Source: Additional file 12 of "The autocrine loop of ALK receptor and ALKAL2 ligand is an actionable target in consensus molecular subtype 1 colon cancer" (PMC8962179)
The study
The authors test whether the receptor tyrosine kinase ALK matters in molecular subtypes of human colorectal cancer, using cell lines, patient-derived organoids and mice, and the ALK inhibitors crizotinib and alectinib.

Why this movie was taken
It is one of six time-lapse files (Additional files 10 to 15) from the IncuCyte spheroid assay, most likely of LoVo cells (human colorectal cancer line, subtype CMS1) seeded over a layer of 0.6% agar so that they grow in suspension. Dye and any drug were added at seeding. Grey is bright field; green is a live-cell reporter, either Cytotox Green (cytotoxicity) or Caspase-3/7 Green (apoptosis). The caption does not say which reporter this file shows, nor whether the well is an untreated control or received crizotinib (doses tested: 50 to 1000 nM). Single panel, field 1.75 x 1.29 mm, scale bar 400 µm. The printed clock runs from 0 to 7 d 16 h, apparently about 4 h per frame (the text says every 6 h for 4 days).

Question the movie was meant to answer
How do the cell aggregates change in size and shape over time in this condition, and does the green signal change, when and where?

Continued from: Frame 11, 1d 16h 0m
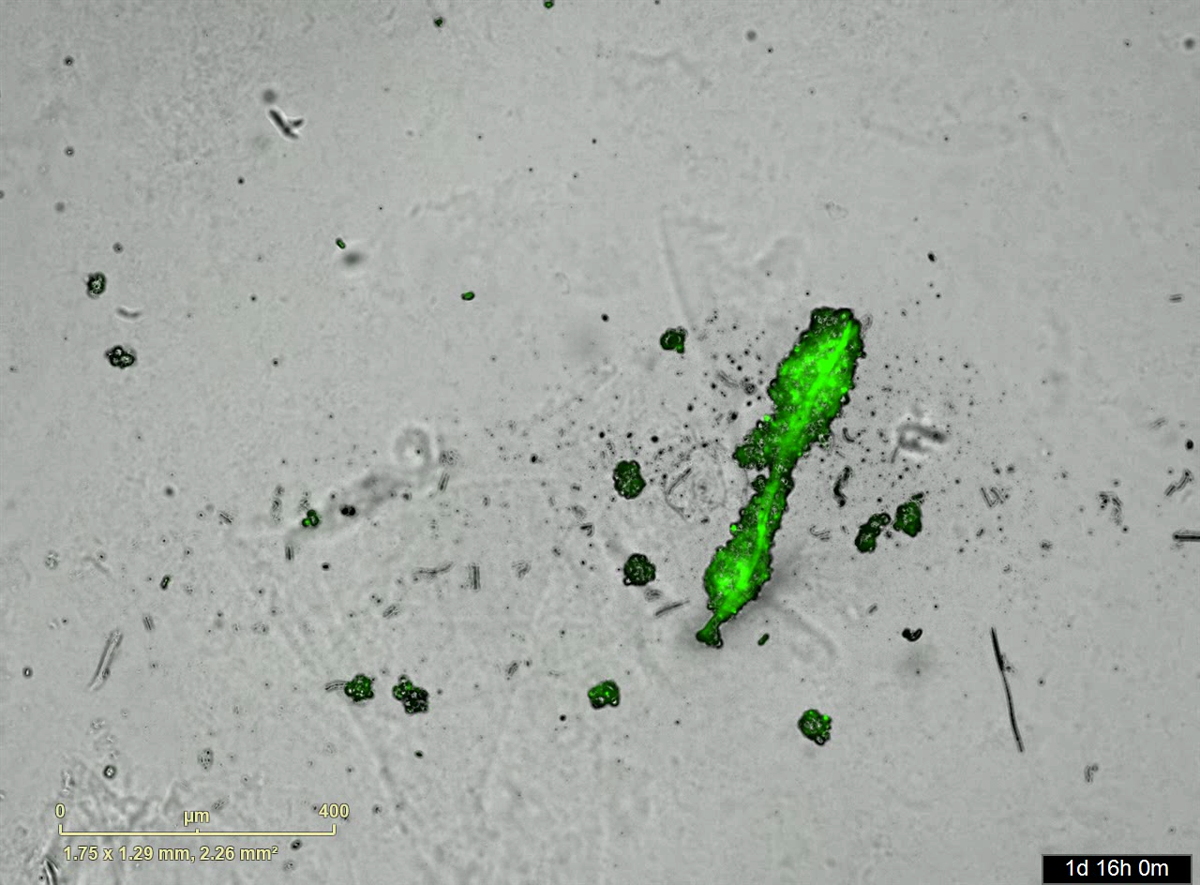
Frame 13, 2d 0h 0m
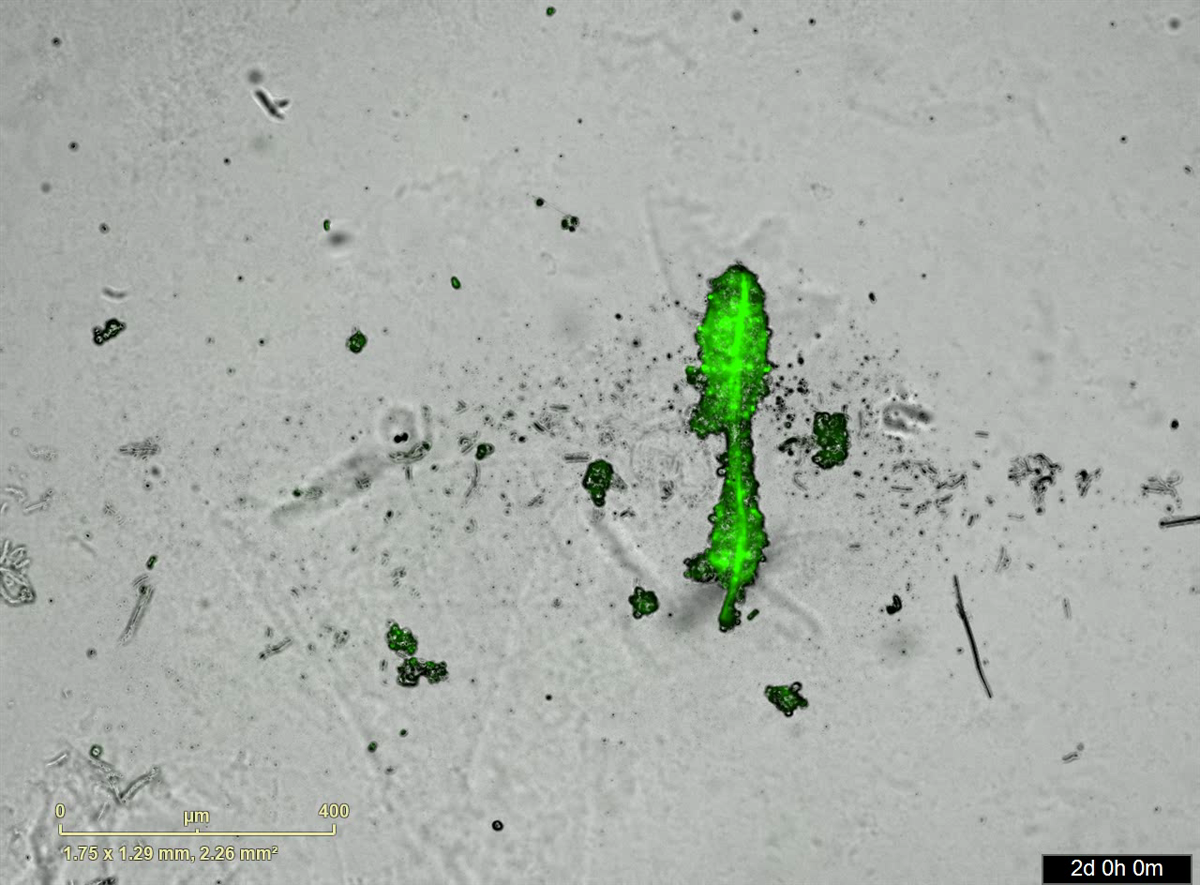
Adhesion is still outpacing growth as the main way these aggregates enlarge. The two free clusters that had drifted close by the neck first touched at a narrow junction, then within about four more hours became one broad block with no clear seam. Spreading cadherin contacts and cortical tension would explain that step. A nearby cluster came to rest against the bulb and now forms a knob on its side, staying attached while the fibre swung. Another is missing beside the brighter mass, where a small new bump may be part of it.

Compaction remains uneven: a second free pair touches but stays distinct, and a formerly round cluster now has protruding cells, through loosening or simply rolling.

The newly attached knob and fused block are dim, so most of their cells probably remain viable. Cell-sized spots persist on the large masses' margins, but labelled spots on free clusters have faded, giving no sign of spreading death.

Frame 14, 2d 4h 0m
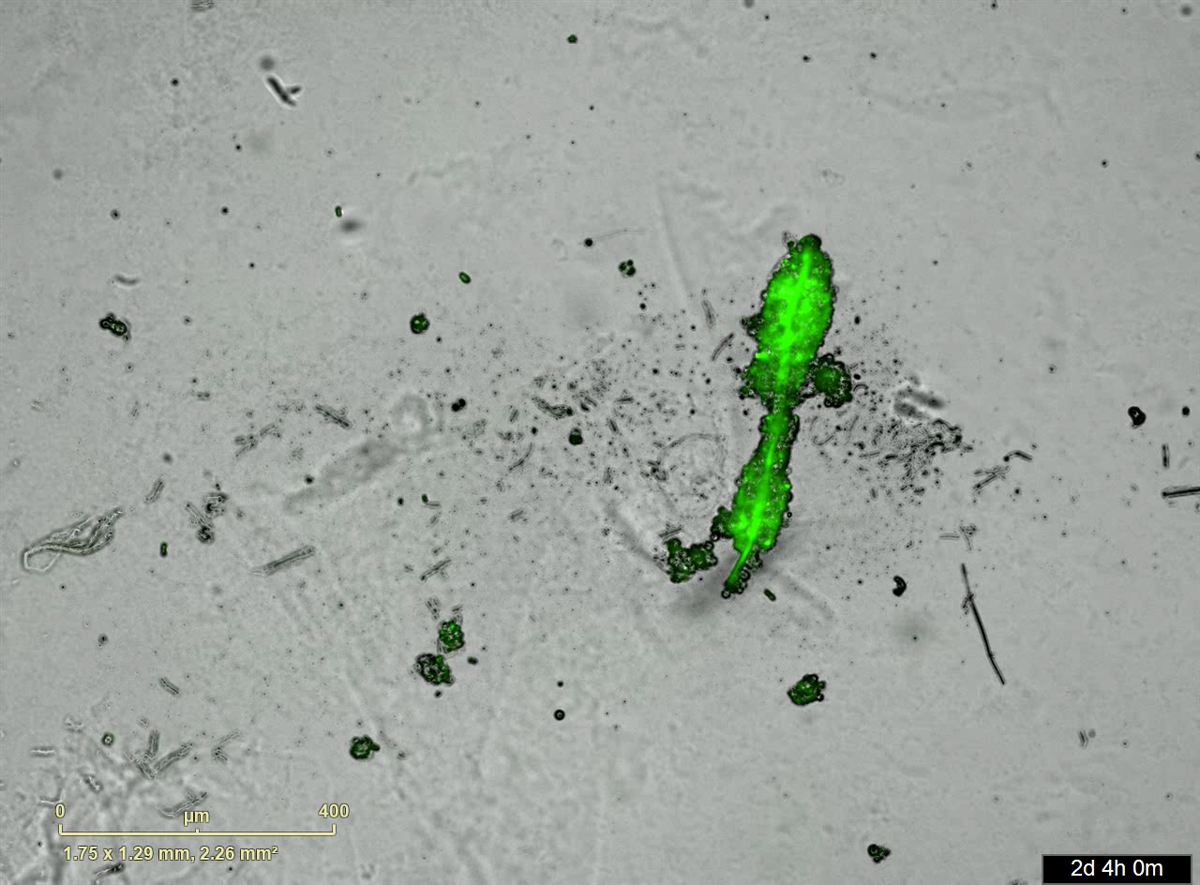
The fused block is rounding up as it is captured. It now lies against the base of the brighter mass beside the neck, as a nearly spherical cluster with a cleft still separating the two. Cortical tension probably rounded it, though rolling could contribute, and the cleft means that contact has come before integration. The fibre tilted toward the block and probably helped bring them together.

Two free clusters are gone from beside the bulb, and a two-lobed body now sits near its tip, so they have probably joined each other. The knob on the bulb has become a shorter bump, consistent with absorption. The more distant pair still touches without merging, although one member has drawn in its trailing cells.

Reporter signal fills more of the brighter mass, possibly from more dying cells inside, but tilt and thickness confound this. The newly joined clusters stay dim, so cell death still does not appear widespread, and adhesion continues to drive enlargement.

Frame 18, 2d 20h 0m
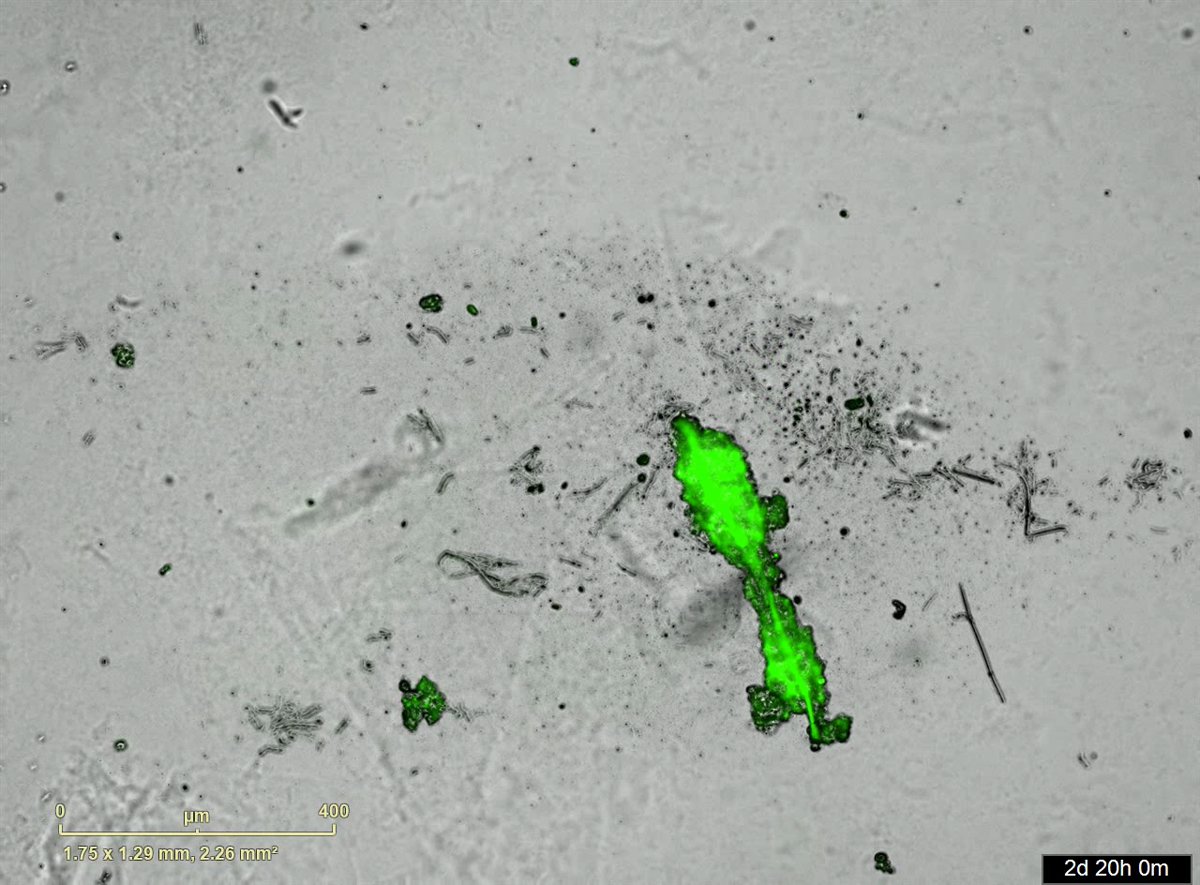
The aggregates are still enlarging by capture, while death inside the brighter mass looks more likely. The two-lobed body closed its gap with the bulb, became attached, then rounded into a blunt knob over about eight hours. In the last four hours the fibre swung, and a lone free cluster vanished from its path as a similar one appeared at the fibre's tip, so it was probably swept up. The distant pair has become one three-lobed body, probably including a nearby cluster now missing. Its lobes persist, so adhesion still precedes compaction. The fused block at the neck now looks smaller, through absorption or turning partly from view.

Reporter signal spread off the fibre through the brighter mass while the fibre barely turned, so tilt explains less than I suggested earlier. More dying or retained dead cells are plausible. At roughly 100 µm wide, the mass is thinner than spheroids that usually form a hypoxic necrotic core. Captured clusters remain dim, though they are also thinner, and treatment remains unknown.

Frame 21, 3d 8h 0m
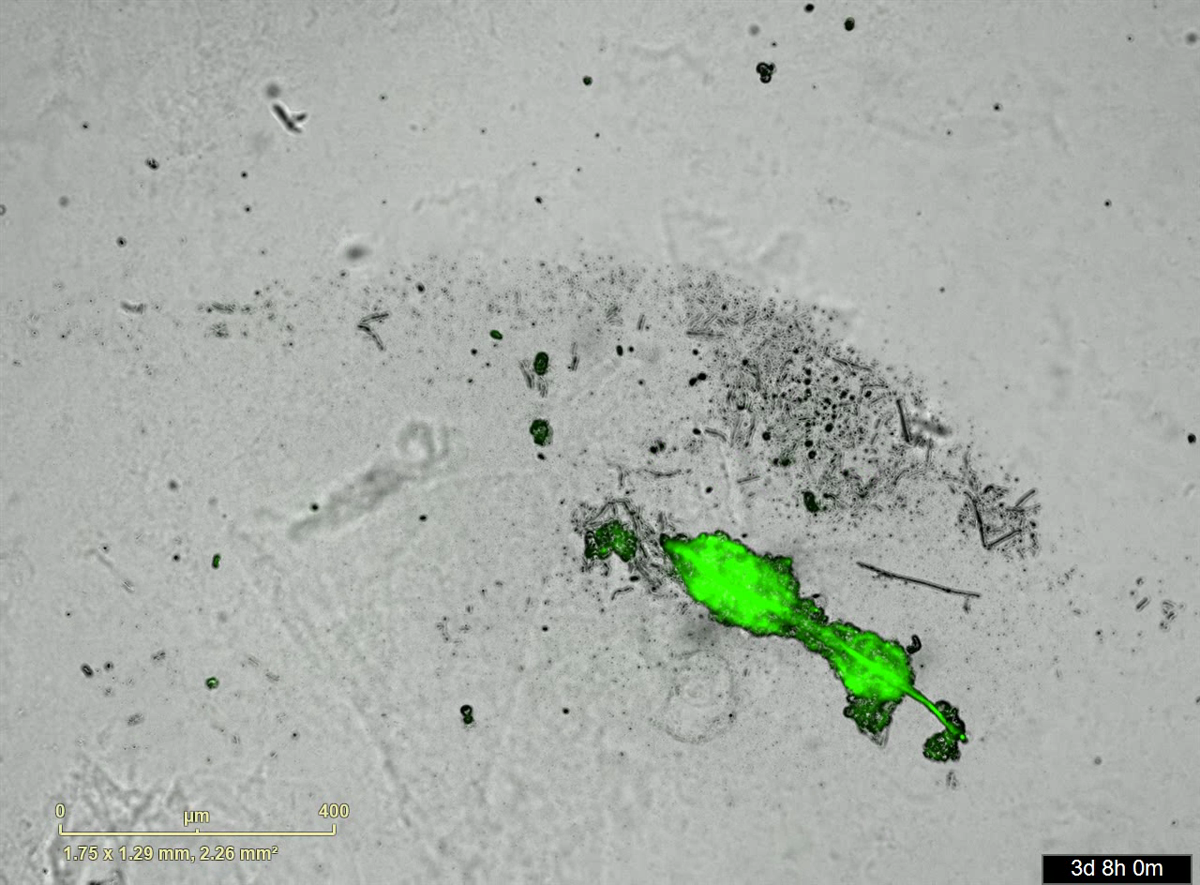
The tissue on the fibre is rounding into separate beads. The bulb has shortened and widened, baring the fibre between itself and the small terminal cluster. This gap opened within four hours as the fibre swung, then persisted as it swung partway back, so it is more than a new view. Cells cohering more strongly with each other than with the fibre, plus cortical tension, would probably produce this. At the neck, the block on the brighter mass flattened into a low shoulder over successive hours, favouring absorption over hiding for its earlier shrinkage. The bulb's knob stays distinct.

The free three-lobed body drew in its outline and drifted to beside the brighter mass's far end, moving with nearby debris, so passive flow probably carried it. A gap remains.

The rise in reporter signal, steady until 2d 20h, has now levelled off. The brighter mass is unchanged, though its brightest parts are already at the display limit. The bulb looks brighter per area, but it also covers less area, so rounding has packed the same labelled tissue more tightly and no new death need be assumed. The knob and most free clusters stay dimmer.

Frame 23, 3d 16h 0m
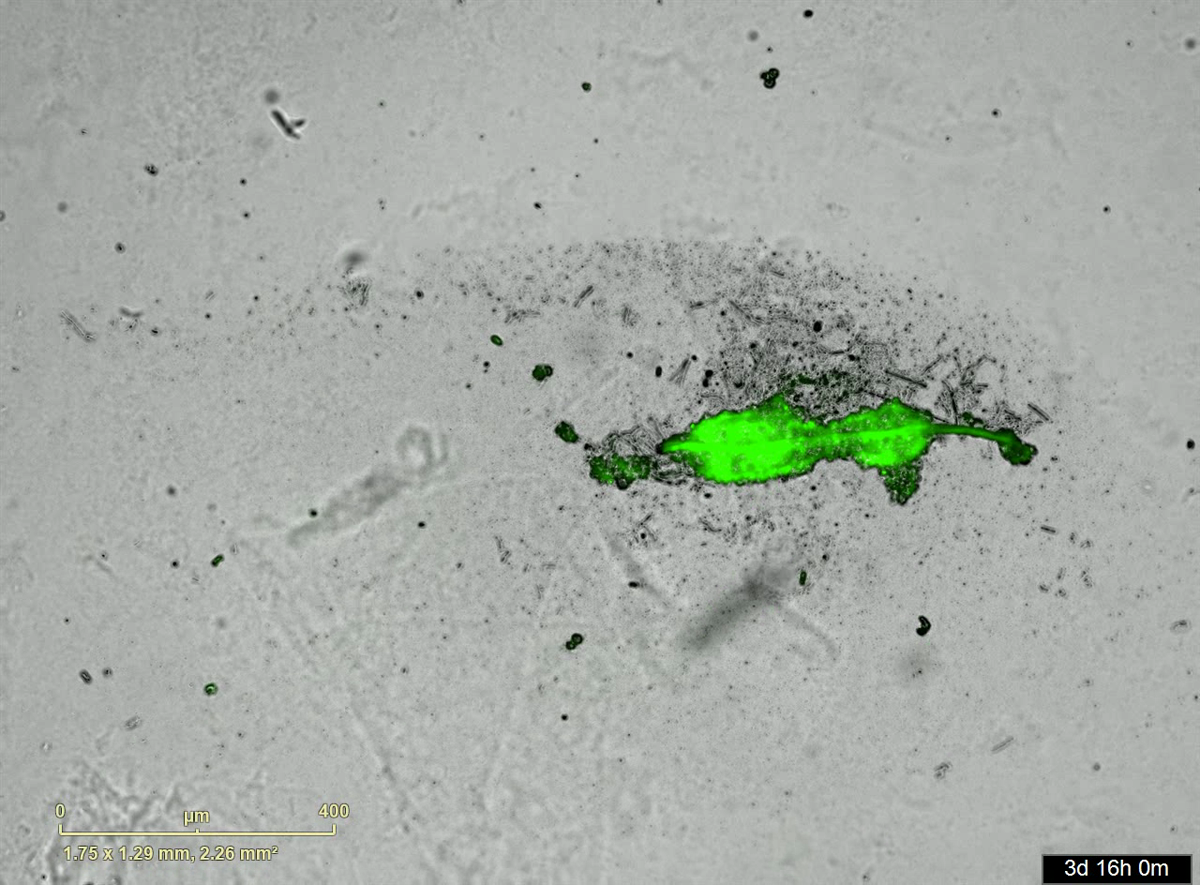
The cells are holding their beaded arrangement rather than growing much, but the waist between the two beads has begun to fill. The bulb stays rounded, and bare fibre still separates it from the terminal cluster after a large swing, mostly in the last four hours. This supports cells cohering to one another more strongly than they spread along the fibre. At the other side of the bulb the waist has thickened from about 40 to 55 µm, probably because tension between the two beads draws cells into it, although rolling could contribute. The terminal cluster has changed from two lobes astride the fibre to one small bud, through compaction or partly a new view, while the bulb's knob remains distinct.

Capture is slow at the far end. The free three-lobed body and a smaller cluster have drifted along beside the brighter mass, but neither has clearly merged, so nearness alone has not yet produced a lasting bond.

Reporter signal is steady in both large masses, apart from some brightening in the thickening waist, so no further death is evident. The knob, terminal bud and free clusters stay dimmer, so any labelled cells are still concentrated in the large masses.

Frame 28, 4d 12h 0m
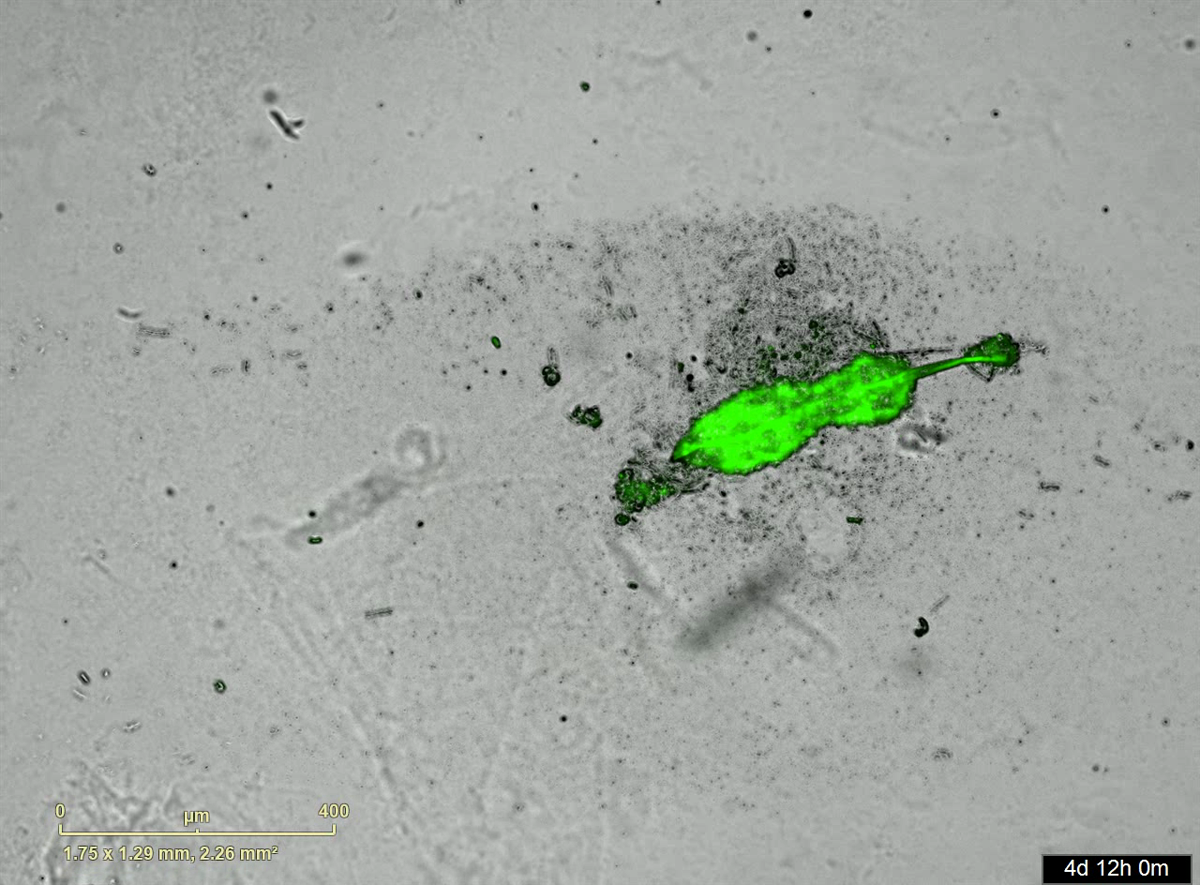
The cells of the large masses are drawing into one smoother body. The bulb's knob shortened step by step and had flattened into the margin by about 4d 4h, while the waist between bulb and brighter mass broadened steadily from about 55 to 70 µm. Most of the fibre's swing came in the first eight hours and rolling could hide a knob, but its gradual loss and continued absence afterwards favour absorption through shared contacts and surface tension. Beading is therefore not simply progressing, although bare fibre still separates the terminal bud.

The three-lobed body has rounded up without merging, and a small cluster, probably the pair that vanished nearby, now lies against it. A dark, almost unlabelled clump of a few rounded bodies drifted in from afar, probably on the flow that gathers debris here.

Reporter signal rose clearly only in the waist, where tissue also thickened; the two masses changed by a few per cent and the brightest parts are at the display limit. Labelled cells are probably being retained rather than newly dying in number. Weakly labelled, cell-sized bodies beside the waist may be shed cells. The total tissue shows no obvious growth.

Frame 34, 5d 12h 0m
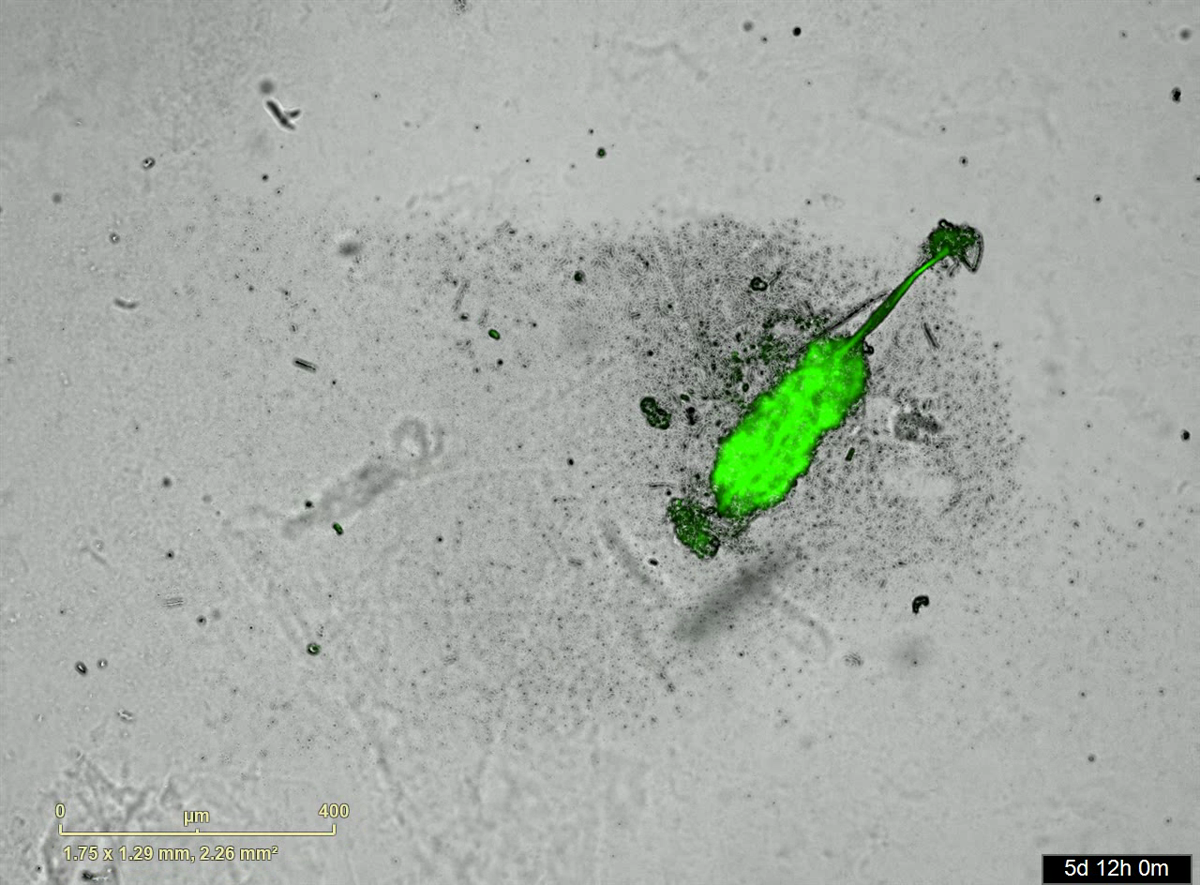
The large masses have nearly become one compact body as the tissue draws in along the fibre. The waist stayed visible until about 5d 8h, then became shallow as the pointed far end turned blunt. The combined mass is roughly a sixth shorter, and more fibre lies bare toward the terminal bud. Most of the swing came in the first half-day, so junctional and cortical tension probably drove the later rounding, although tilt or cell loss could also shorten it.

Two free clusters first touched at about 4d 20h, remained a dumbbell for several frames, then drew into one oval, repeating adhesion before compaction. The larger free cluster stretched and then rounded, but has still not clearly fused with the far end of the mass.

Reporter signal stays strong throughout the main mass and weaker in the bud and free clusters, consistent with retained dying or dead cells but not proof of new death. Weakly labelled, cell-sized bodies remain alongside, probably shed cells. With no net enlargement evident, proliferation is not visibly outpacing loss.

